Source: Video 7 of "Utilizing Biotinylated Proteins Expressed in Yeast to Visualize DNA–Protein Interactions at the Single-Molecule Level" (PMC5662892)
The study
The authors biotinylate Avi-tagged budding yeast proteins in vivo with BirA, purify them, label them with streptavidin-coated quantum dots and image them with DNA by TIRF microscopy in a flow cell. No cells are filmed.

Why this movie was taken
It tests purified origin recognition complex (ORC), labelled on Orc1 with Qdot705 (405 nm excitation; grey spots), with λ DNA carrying an inserted yeast replication origin, ARS1. Each DNA is tethered to the coverslip by one end and drawn out by buffer flow (100 μl/min; left to right in the paper's scheme). DNA was stained with SYTOX Orange and recorded in a separate channel, apparently not shown here. Unbound protein was flushed out before imaging. Single grey panel, 21 frames; the methods give 100 ms exposure and 100 ms interval, but no clock is printed. Scale bar 10 µm.

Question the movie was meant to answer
Is there labelled ORC signal associated with the tethered DNA, and if so, how are the spots arranged and how do they behave over time?

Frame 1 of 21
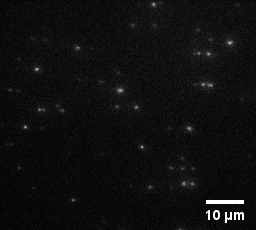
The system is purified yeast origin recognition complex (ORC), very probably sitting on single λ DNA molecules that carry the ARS1 origin. ORC is a six-subunit ATPase that, in yeast cells, binds the A and B1 elements of an origin in an ATP-dependent way and serves as the platform for loading the Mcm2-7 helicase. It also binds other DNA with lower specificity (PMC7998030). Here each spot reports a quantum dot on Orc1, not the DNA; the test is whether ORC stays on DNA held out by flow, and where.

Labelled complexes are already present after the wash. Several lie in short rows along the expected flow axis, including one of three spots about 3 µm apart and pairs or triplets spanning a few micrometres. The DNA recording of this same field shows molecules stretched to about 12 µm, and each of these rows lies on a single one. Some DNAs therefore carry more than one ORC, which a single ARS1 site would not explain. The complexes sit mostly about midway along the DNA, at its free downstream end, or between the two; the upstream half is almost empty. A few spots lie off any stretched DNA and are probably dots stuck to the glass. Brightness varies, perhaps through clustering, blinking or height in the evanescent field. One frame cannot show whether binding is stable.

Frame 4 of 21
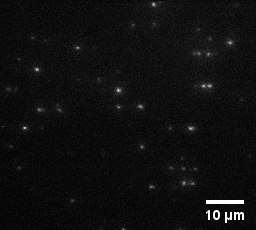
ORC stays bound through these few frames, probably under a second by the stated timing, while the DNA beneath it fluctuates in the flow. None of the bright complexes is lost. The clearest case is the pair of complexes in the middle of the field: the downstream one shifts roughly 0.7 µm along the flow axis, falls back, then moves out to about 1 µm, and its upstream partner moves in step by less than half as much.

Coupled motion that grows downstream is what one flexible DNA anchored upstream should produce, as thermal motion and drag vary its extension. It favours ORC riding on the DNA over independent sliding along it, and strengthens the earlier idea that a row is one molecule. The three-spot row hints at the same gradient, its last member moving most.

Several solitary complexes barely move, so they could be stuck to glass or bound near a tether. Small brightness changes look like flicker, not binding or release.

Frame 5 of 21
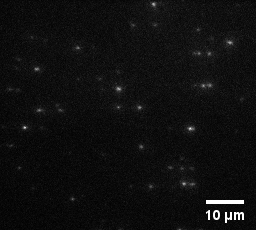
ORC remains on its DNA while each molecule keeps fluctuating on its own. In the row of three evenly spaced, dimmer complexes, the last member falls back about 0.9 µm toward its neighbour and the other two only about 0.3 µm. This strengthens the hint of a downstream-growing gradient and fits one flexible DNA anchored upstream, briefly less extended. The middle pair also retracts slightly, whereas the faint pair at the upstream edge of the field moves downstream by roughly half a micrometre. Opposite motions rule out stage drift or a shared flow pulse.

The solitary bright complex beside the middle pair shifts sideways by about 0.4 µm, so it too is riding on DNA rather than fixed to glass; most other solitary complexes hold almost still.

A faint spot upstream of a bright complex drops to background, and another near the upper rows dims. Dot blinking or DNA rising out of the evanescent field could explain this as well as ORC release; one frame cannot decide.

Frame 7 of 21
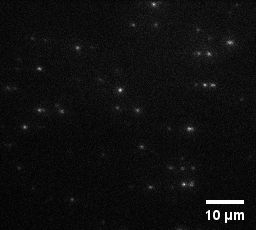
ORC stays on the DNA while individual molecules stretch, recoil and now swing sideways. In the bright right-hand row of three, the complexes move downstream by roughly 0.3, 0.45 and 0.9 µm from first to last, so their spacing widens as if one DNA anchored upstream were extending. The middle pair meanwhile recoils, and its downstream member swings about 0.7 µm across the flow while its partner moves only about 0.2 µm. The same gradient across the flow is what a tethered, wagging chain should show, and ORC sliding along the DNA cannot explain sideways motion.

The faint complex upstream of a bright one, which had dropped to background, is visible again in nearly the same place. One of the upper complexes also almost vanishes and returns within these frames. With free protein washed out, blinking or excursions in the evanescent field are likelier than release and rebinding, so I would not count the earlier dimming as ORC loss.

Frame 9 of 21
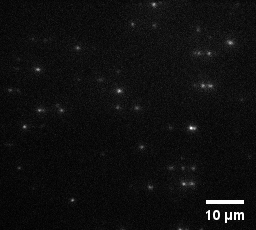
ORC stays bound while its DNA reverses the motions of the previous interval, which looks like a tethered polymer fluctuating about a mean extension. In the bright right-hand row, the three complexes recoil upstream by roughly 0.2, 0.5 and 0.7 µm from first to last, undoing much of the earlier stretch with the same downstream-growing gradient. The downstream member of the middle pair swings back about 0.6 µm across the flow while its partner hardly moves. ORC sliding along the DNA would not explain such coordinated returns.

The bright complex below this row moves downstream by about 0.6 µm, and the faint one some 5 µm upstream of it by about 0.3 µm, both drifting the same way across the flow. They probably share one DNA. The bright signal also resolves into two touching spots, so it probably holds at least two dots.

The dimmer lower row barely shifts, so movement differs between molecules. Brief dimming of an upper complex reverses, and no bright complex is lost.

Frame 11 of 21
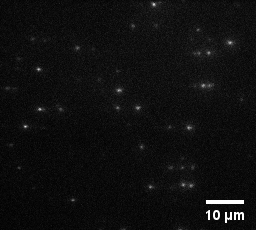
ORC mostly remains bound while its DNA carriers relax and swing independently. The strongest evidence is the bright double complex below the right-hand row: it recoils upstream by about 0.7 µm over two successive steps, while the faint complex 5 µm upstream retreats only about 0.2 µm. This undoes the last extension with the same downstream-growing gradient, supporting one shared DNA. The bright complex also dims and its two dots become hard to separate, probably through blinking, motion during the exposure or a rise in the evanescent field.

The faint pair at the upstream edge recoils too, by roughly 0.7 and 1 µm, whereas the downstream member of the middle pair extends slightly, again ruling out a common flow pulse. In the lowest bright pair, the downstream complex swings across the flow about twice as far as its partner.

One upper complex nearly vanishes and returns. A very faint, immobile spot upstream of the lowest bright pair, steady in every earlier frame, falls to background in frame 11. It lies at the anchored end of a DNA; release, bleaching or blinking could each do this. A few solitary complexes stay put, so glass attachment remains possible for them.

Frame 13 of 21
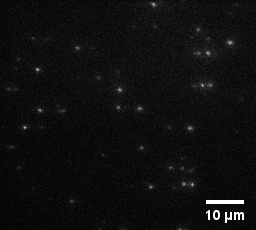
ORC stays on the DNA while the dimmer lower row of three, which recoiled along the flow in frame 5, now wags sideways. Its last complex swings about 0.8 µm across the flow and falls back about 0.4 µm, while over the interval the middle one moves only about 0.2 µm and the first hardly at all. The swing of the last complex comes almost entirely in the last frame. That downstream-growing gradient is what one upstream-anchored DNA should give, and it now holds across the flow as well as along it, which sliding of ORC could not produce.

The bright double complex extends by about 0.6 µm, its two dots resolving again, then recoils more than half of the way. Its earlier dimming therefore was not loss. The downstream member of the middle pair smears along the flow, probably moving within the exposure, then sharpens about 0.4 µm downstream.

One upper complex fades to near background. With free protein washed out, blinking or height changes are likelier than release.

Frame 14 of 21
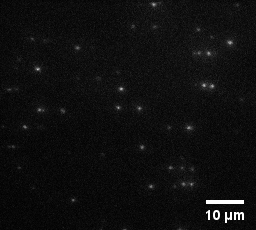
ORC stays on the DNA as the chains shift again, with no clear loss. In the bright right-hand row all three complexes move downstream by nearly the same amount, about 0.4–0.5 µm, and the last also swings about 0.25 µm across the flow. Near-equal steps mean that this time the DNA probably lengthened mainly between the tether and the first complex. The downstream-growing gradient is therefore a tendency, not a rule for every step, as expected when segments of one chain fluctuate partly independently.

The last complex of the dim lower row returns about 0.3 µm both downstream and across the flow while its neighbours hold still, so its earlier swing was a reversible DNA fluctuation. The double complex recoils about 0.3 µm, its faint upstream partner hardly at all.

The inner complex of the well-spaced pair on the upstream side again shows as two dots, because its fainter member, 1 µm downstream and dim for the last two frames, has recovered. The spacing is the same as at the start, so two separately bound dots, one of them blinking, is likelier than motion within the exposure. The faded upper complex is visible again, which favours blinking or height changes over release.

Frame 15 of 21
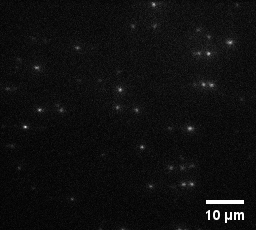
ORC remains bound while the DNA changes shape beneath it, most strongly toward the downstream ends. The outer complex of the middle pair recoils by about 0.7 µm and swings about 0.5 µm across the flow, while its upstream partner retreats only about 0.2 µm. In the dim lower row, the last complex swings back across the flow by nearly 0.9 µm as the first two hold almost still. Its blurred signal probably means that the chain moved during the exposure. Meanwhile the double complex extends by about 0.3 µm and its faint partner by about half that, so the molecules are still fluctuating independently.

A faint complex on the upstream side fades almost to background. A faint spot about 1.3 µm to the side of the outer complex of the well-spaced upstream pair reappears exactly where it was seen in earlier frames. It lies off that DNA and does not share its swings, so it is probably a blinking dot stuck to the glass rather than a new arrival. Release of the fading one cannot be excluded. The bright complexes all persist.

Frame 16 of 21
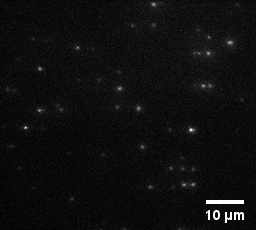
ORC stays bound while the DNA again reverses its last excursions. In the dim lower row, the last complex swings back across the flow by about 0.9 µm and sharpens, while the first two move 0.2 µm or less. The outer complex of the middle pair also returns, about 0.5 µm downstream and a similar distance across the flow, with its partner almost still. The double complex and its faint upstream partner shift together across the flow by 0.3–0.4 µm, but only the double complex extends, by roughly 0.4 µm. The last complex of the bright right-hand row instead recoils by about 0.45 µm, so the chains still fluctuate independently.

A solitary bright complex on the upstream side appears about 0.7 µm further downstream. It is probably riding on DNA too, although alternating blinking of two nearby dots could mimic this step. A few faint spots strengthen while others weaken, as flicker would produce, and no bright complex is lost.

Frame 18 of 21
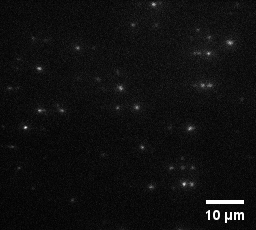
ORC stays bound while the outer parts of the chains recoil and swing. In the lowest bright pair, the downstream complex retreats about 0.4 µm in two steps while its partner holds still, as expected if only the DNA between them shortens. In the dim row, the last complex smears downstream, then falls back about 0.5 µm; the last two swing about 0.4 µm across the flow and the first hardly moves.

The double complex dims sharply and blurs, then partly recovers, so it was not lost. It and its faint upstream partner shift together across the flow by about 0.4 µm, further supporting one shared DNA.

The outer complex of the middle pair briefly shows two lobes, then looks compact again, suggesting motion within the exposure or a second dot. The solitary upstream complex steps back, then appears elongated between its two positions, so my caution about alternating dots remains. One faint spot has faded; blinking or release are both possible.

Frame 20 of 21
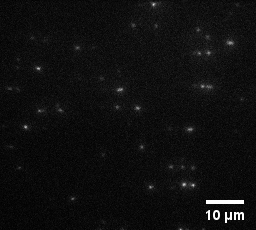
ORC stays bound while the DNA takes up slack it had just lost. In the lowest bright pair, the outer complex moves downstream about 0.4 µm in two steps and sharpens while its partner stays put, undoing its recent recoil. The double complex regains brightness, extends about 0.5 µm, then falls back, whereas its faint upstream partner barely moves; its earlier dimming was therefore not loss.

The bright right-hand row holds still, then bends across the flow by roughly 0, 0.2 and 0.4 µm from first to last, again the gradient of an upstream-anchored chain. A well-spaced pair on the upstream side behaves alike: its outer member extends, then recoils about 0.8 µm, its partner only about 0.2 µm.

The bright complex beside the middle pair becomes elongated along the flow with two lobes, so it probably carries two dots. Among the upper complexes, one brightens almost in place, which favours blinking. Two faint spots fade to near background; release remains possible there.

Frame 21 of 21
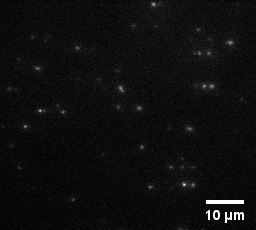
ORC is still bound in the last frame, and several DNAs are extending again. In the bright right-hand row the complexes move downstream by roughly 0.2, 0.45 and 0.55 µm from first to last, and the last, smeared before, is compact again. The outer member of the well-spaced upstream pair swings out about 0.75 µm downstream and 0.5 µm across the flow while its partner stays put. The fainter second dot of that partner brightens, still 1 µm from the first as at the start. The bright complex beside the middle pair turns from lying along the flow to oblique, as two dots on a bending DNA segment might, though motion during the exposure could contribute. The lowest bright pair holds still.

One upper complex fades and a faint spot shows beside the dim row, probably flicker.

Overall, no bright complex is lost in about 2 s by the stated timing. The DNA recording of the same field shows the free DNA ends moving with the outermost complexes frame by frame, while complexes nearer the tether wander only about 0.1 µm and show no net drift. This supports stable ORC–DNA association, but the record is too short for a lifetime, and no map of this DNA is available here to say which spots are ARS1.

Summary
The system is purified ORC, carrying Qdot705 on Orc1, bound to λ DNA (probably λ-ARS1) that is tethered at one end and stretched by flow. The filming lasts about 2 s at 100 ms per frame, or about 4 s if the interval follows each exposure. ORC is already bound in frame 1, after the wash, with several complexes arranged in rows along the flow axis. From frame 4 onward, many complexes move like beads on a flexible chain. Downstream members usually move furthest (up to about 1 µm), upstream partners move less, and excursions reverse within a few frames. Neighbouring molecules move independently, which rules out stage drift or one shared flow pulse. In frame 13 (about 1.2 s, or 2.4 s) the last complex of the dim lower row swings 0.8 µm across the flow, reaches the opposite side in frame 15 and swings back in frame 16. Bright complexes flicker or blur, but all persist to frame 21. Most faint spots that vanish come back, but two very faint ones do not: one at the anchored end of a DNA (from frame 11) and one off any stretched DNA (from frame 17). Release, bleaching or long blinking could each explain this.

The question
Largely answered. Labelled ORC signal is associated with tethered DNA. Pairs and rows of two or three, spaced about 1–6 µm, each lie on one stretched DNA about 12 µm long in the DNA recording of the same field (Movies 6 and 8). On six molecules the free DNA end moves with the outermost complex frame by frame (correlation 0.80–0.92 along the flow, 0.84–0.98 across), and DNA more than 1.5 µm upstream bends with it. Complexes nearer the tether wander only about 0.1 µm with no net drift, so no sliding beyond a few hundred base pairs is seen. Several spots off any DNA hold within about 0.07 µm and are probably stuck to the glass. Some complexes on DNA are just as still, so immobility alone does not mark glass binding. The movie cannot say which spots occupy ARS1. It is also too short for a lifetime: elsewhere ORC unbinding had a fast phase of about 9 s and a slow one of about 20 min (PMC7998030).

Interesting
1. Complexes sit at similar places on different DNAs. On 13 molecules, 9 of 31 spots lie about midway along the stretched DNA, 11 at its free end, 10 between or near these and only 1 in the upstream 40%. Random binding should not do this. One fixed DNA orientation with ARS1 or an AT-rich stretch near the middle could, and the free end might attract ORC or the dots themselves. Confidence is high for the pattern, low for its cause. Map positions with and without ARS1, with the DNA tethered by the other end, and with dots alone.

2. Some bright signals are two dots. The inner complex of the well-spaced upstream pair holds two dots a steady 1.0–1.1 µm apart in most frames, even as the fainter one blinks, which is roughly 4 kb and too far for one ORC. The double complex is similar at about 0.8–0.9 µm. Confidence is high for two dots, low for clustering. Label ORC in two colours and compare spacings with random placement.

3. The inner complexes stay put although ORC elsewhere can diffuse rapidly along DNA until an origin halts it (PMC7998030). These may be the slow, sequence-held fraction left after the wash. Confidence is low over so short a record. Film for minutes, tracking each complex relative to the DNA end, with and without ARS1.

